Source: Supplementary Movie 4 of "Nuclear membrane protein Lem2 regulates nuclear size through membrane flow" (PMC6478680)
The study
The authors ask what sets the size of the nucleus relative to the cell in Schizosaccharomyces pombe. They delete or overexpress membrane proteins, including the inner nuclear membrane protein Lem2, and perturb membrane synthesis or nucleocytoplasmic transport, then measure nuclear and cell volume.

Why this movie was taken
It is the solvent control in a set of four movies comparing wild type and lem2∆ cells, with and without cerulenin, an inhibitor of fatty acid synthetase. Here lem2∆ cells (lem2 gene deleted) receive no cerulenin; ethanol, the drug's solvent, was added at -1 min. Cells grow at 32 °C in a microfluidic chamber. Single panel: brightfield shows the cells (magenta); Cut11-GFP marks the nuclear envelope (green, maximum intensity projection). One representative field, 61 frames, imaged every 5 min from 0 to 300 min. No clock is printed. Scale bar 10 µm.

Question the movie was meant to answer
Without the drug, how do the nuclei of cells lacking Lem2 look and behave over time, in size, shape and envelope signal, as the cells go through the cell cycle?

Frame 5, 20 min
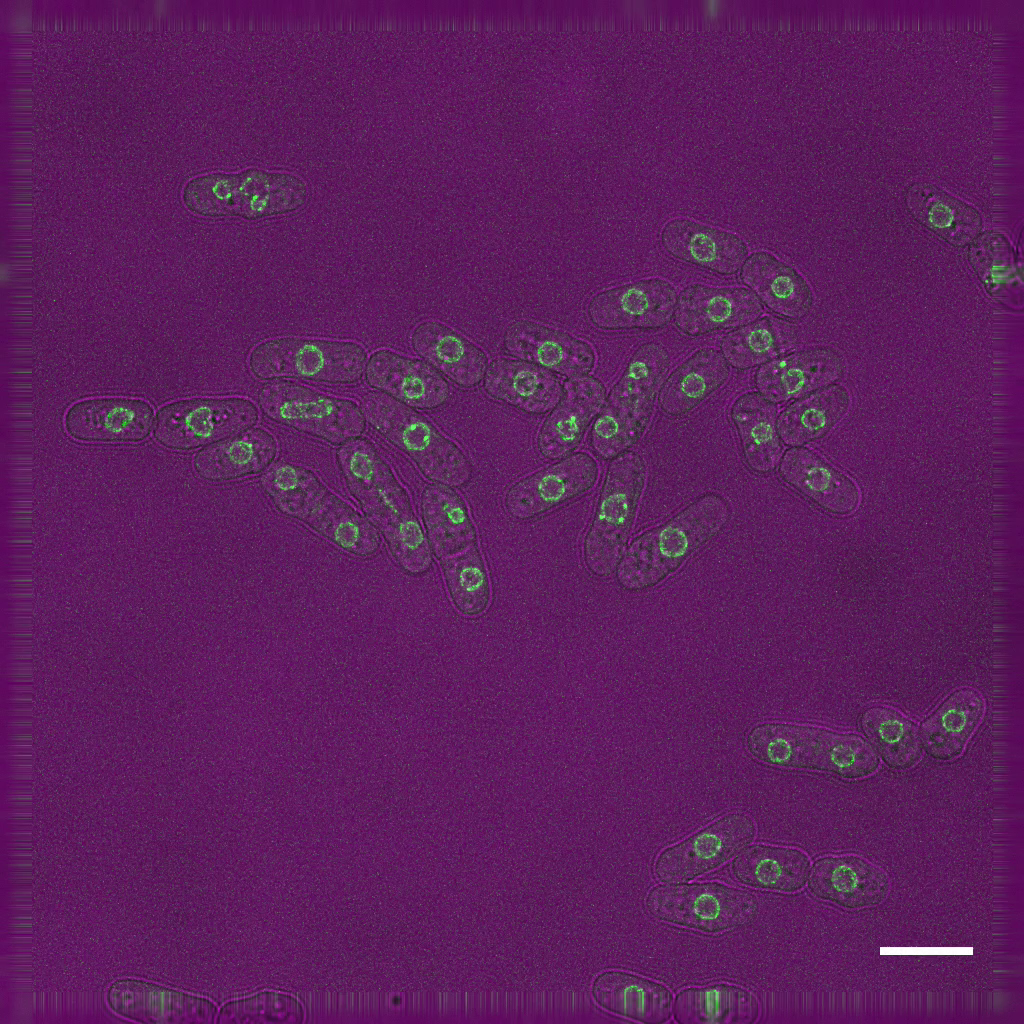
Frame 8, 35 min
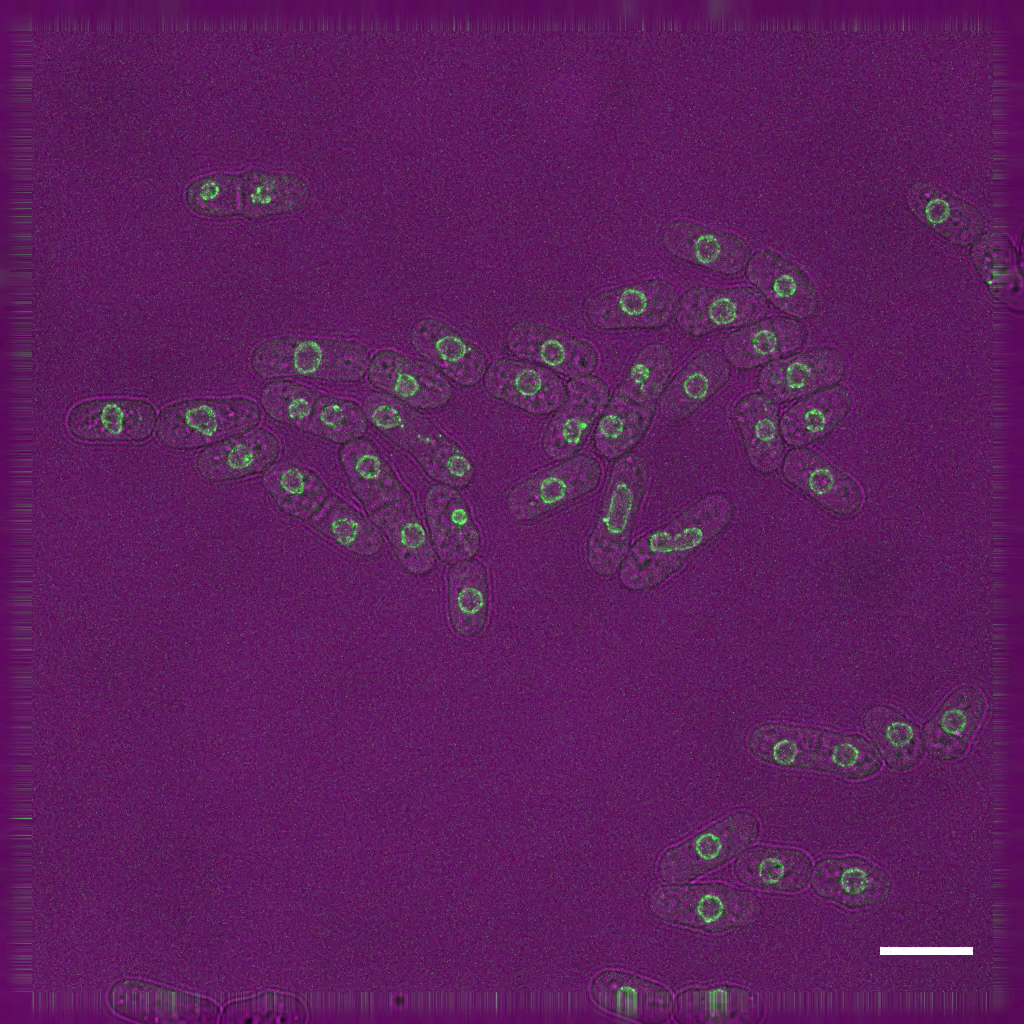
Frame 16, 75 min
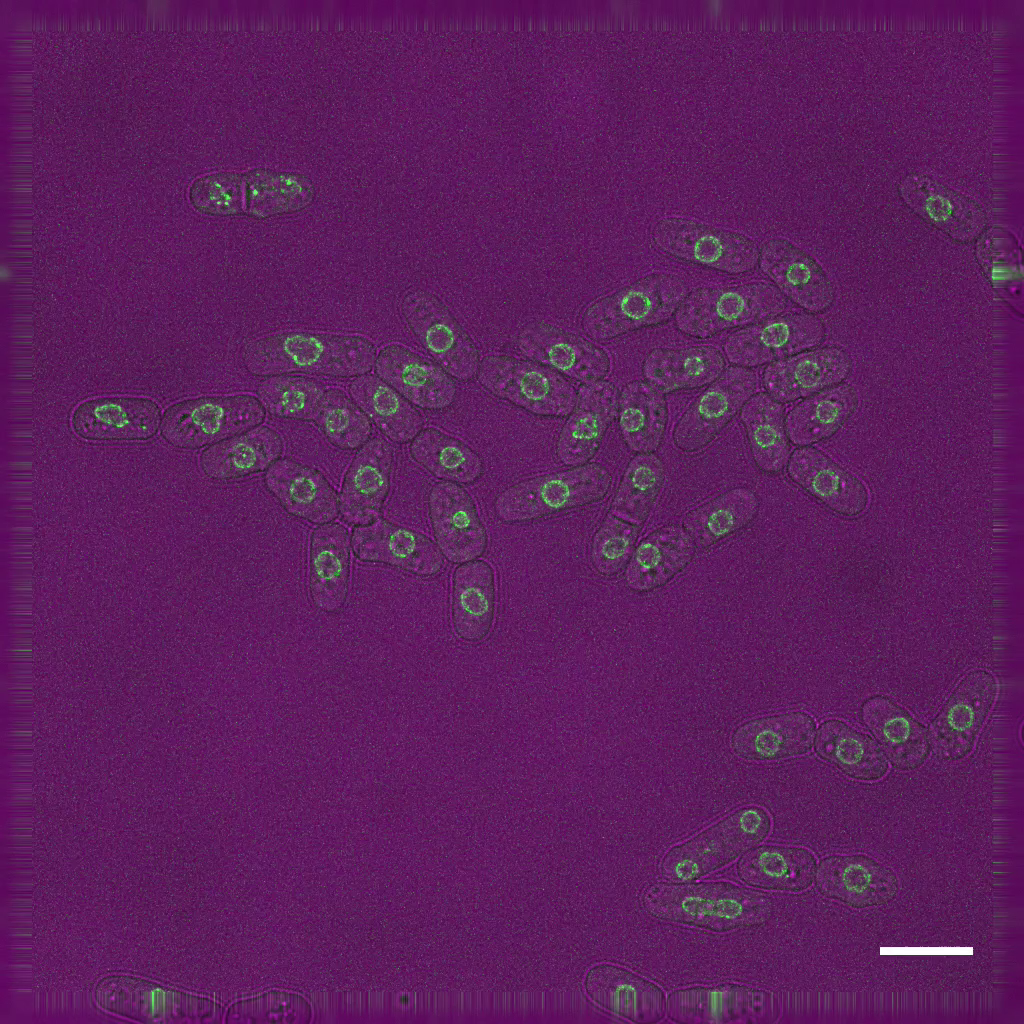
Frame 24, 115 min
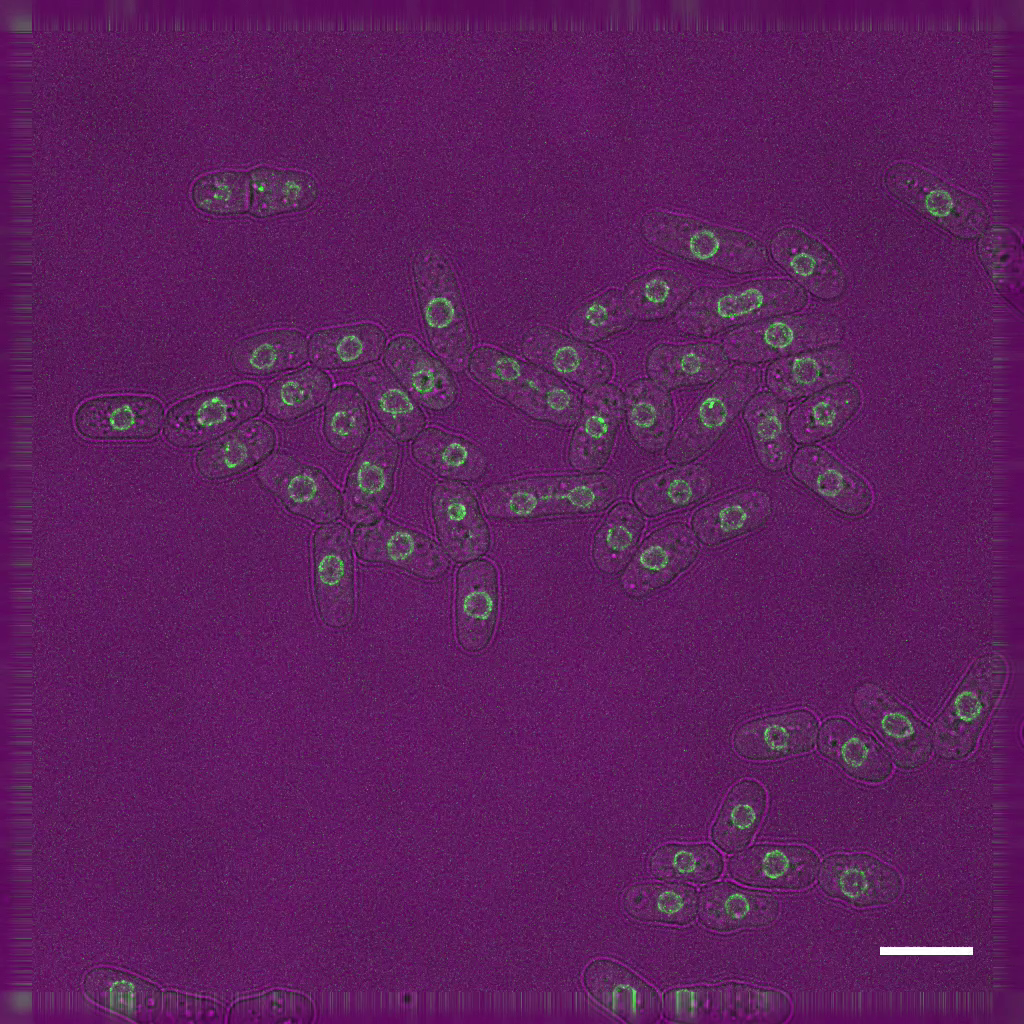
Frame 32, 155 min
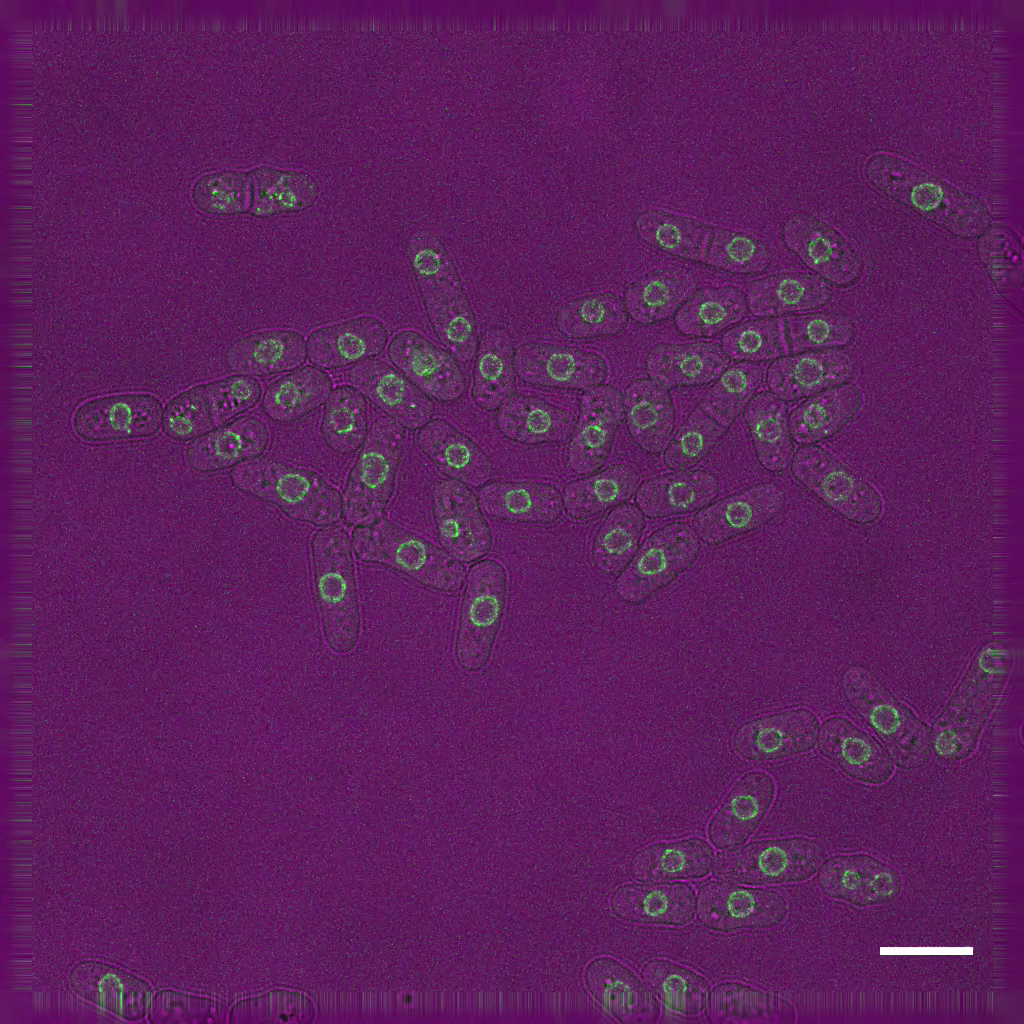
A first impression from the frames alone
Both daughters of an apparently normal nuclear division stop dividing and dim together for over four hours. Seen: this nucleus carries bright Cut11 patches or foci from about 5 min and splits evenly with a bridge at 40 min. The cell septates by 65-75 min. By eye-tracking, both daughters stay undivided to 300 min. Their rims become dim, broad discs from about 180 min, while the neighbouring pair that divided at the same time goes on to divide again. These two dropouts arise during the movie, so they add to the nuclei that never divided from 0 min. Inference: a shared fate in sisters suggests a fault inherited from the mother or made in that mitosis (chromosome loss, DNA damage, envelope or pore damage), not independent random ruptures. Lem2 is linked in other work to centromere attachment at the spindle pole body, so missegregation is a reasonable candidate.

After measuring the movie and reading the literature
Two sister cells without Lem2 stop growing together
In one field of yeast lacking the nuclear membrane protein Lem2, two sister cells stopped elongating and dividing together while their nuclear rims faded; 4 of 12 followed divisions gave two non-dividing sisters and only 1 gave a mixed pair, which hints at a shared origin without showing its cause.

What is missing comes first. There is no chromosome, DNA-damage or import marker, no Lem2 add-back, no blinded or replicate lineage scoring, and no full wild-type lineage count. Cause is therefore untested, and no tool calls remain.

The first reader saw two lem2∆ daughters leave the cell cycle together. That is there, in 2 of 2 daughters. The nucleus splits at 40 min, the cells are apart by 85 min, and both stay single to the end, 260 min after division. Two neighbours born at the same time divide after about 180 and 230 min.

Time alone is weak evidence, because 13 measured cycles range from about 155 to 255 min. Better evidence is that the sisters barely lengthen while the neighbours reach about 13 µm (by eye), and that their rims fade by about a third while neighbours and wild type do not. Their nuclei also widen. In one sister the same Cut11 is spread over more envelope; in the other, Cut11 is lost too. The mitosis was not clearly normal: its bridge was blobby and left a fragment.

Is the fate shared more than chance allows? Of 12 followed interior divisions, 6 gave two dividing daughters, 1 gave two growing but undivided daughters, 4 gave two failing daughters and 1 was mixed. Leaving out the undecided pair, so few mixed pairs arise in 1.0% of shuffles. A stricter count gives 2.2%; the least favourable gives 12% (a check and exact recount). One failing cell, 53, never dimmed. Scoring was by eye and unblinded. Sister concordance is a good lead in one field, not an established property of lem2∆.

An inherited fault is partly supported, at about 50%. Missegregation and a poor maternal membrane or metabolic state explain it equally well. Damage-checkpoint arrest fits less, since such cells usually elongate. Chance pairing remains about 25%.

Elsewhere, no tracked repeat was obtained. Wild type showed none among the few candidate tracks viewed; Movie 3 has one possible pair under drug; Movie 8 is too short.

The source paper uses the movie as a control, and I found no lineage fates in its searched text, Fig. 2 or Supplementary Fig. 6; other figures were not viewed. Supplementary Fig. 6b shows a spontaneous shrinking nucleus in one control lem2∆ cell. Paired arrest after a faulty mitosis is known in budding yeast. Hirano and colleagues report no growth defect in lem2∆, so the 9 of 24 failing newborns here may be specific to strain or chamber. I class this as a new case of a known kind.

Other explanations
1. Chromosome missegregation in that mitosis, about 25%. For: blobby bridge and fragment. Against: no chromosome marker; daughters similar in size; the centromere-clustering defect described is synthetic with csi1.
2. Poor state inherited from the mother (membrane, ER, metabolism), about 25%. For: other lem2∆ cells are dim or granular from 0 min and never divide. Against: this mother looks no more granular than her neighbour. Rivals 1 and 2 together make the 50% above.
3. Independent dropout, paired by chance, about 25%. For: 9 of 24 followed newborns fail, and the least favourable scoring gives p = 0.12. Against: p = 0.006-0.02 in the other scorings.
4. Slow cycle or reversible quiescence, about 12%. For: longest cycle about 255 min against 260 min followed. Against: little elongation and fading rims.
5. DNA-damage checkpoint arrest, about 7%. Against: such fission yeast cells normally elongate (established knowledge); these do not.
6. Local crowding, light or chamber effect, about 6%. Against: dividing cells touch the sisters; crowded wild type looks healthy.

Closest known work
Nearest in logic: PMC3280967 (opened at passages): in budding yeast, failed separation of one chromosome arm leaves both daughters arrested in the next G2. Same: one bad mitosis, two arrested sisters. Differs: defined lesion, organism, and a demonstrated checkpoint.
Nearest in genotype: PMC7264229 (opened at passages): reports no growth defect for single lem2∆, mitotic leakage in 2/182. Differs: no sister fates; 9 of 24 newborns fail here, in other medium and chamber. The source (opened) cites earlier work for slow growth of lem2∆, so reports disagree.
PMC6478680 (source, opened): Supplementary Fig. 6b, a spontaneous nuclear change in one control lem2∆ cell.
PMC5478097 (opened at passages): fission yeast growth and death lineages; the passages returned did not report sister correlation.
PMC10730020 (opened at passages): Lem2 with Csi1 in centromere clustering.
PMC4813296 (abstract only): fatty acid synthase inhibition disturbs chromosome separation.
Left as new: a count of paired sister dropout in untreated lem2∆, from one field. Literature search was limited (5 searches).

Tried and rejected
Bleaching or focus: wild-type and growing neighbours stay bright. Tracking swap: checked frame by frame. Pure dilution as a general rule: rejected, because most failing cells also lose about 10-30% of summed Cut11 and several widen little. Wild-type single-descendant tracks at frame 5: the tracker gave 17; 11 were viewed, 7 start in empty field and 4 real nuclei divide. A rim threshold of 27 separated nothing. A check gave no output and was replaced by a check. The edge pair 30/36 of a check, cut-like at the start and both failing, and the pre-movie pair 21/22 of a check, mixed, are outside the main count. In a check the scoring labels miscounted one healthy pair; corrected above.

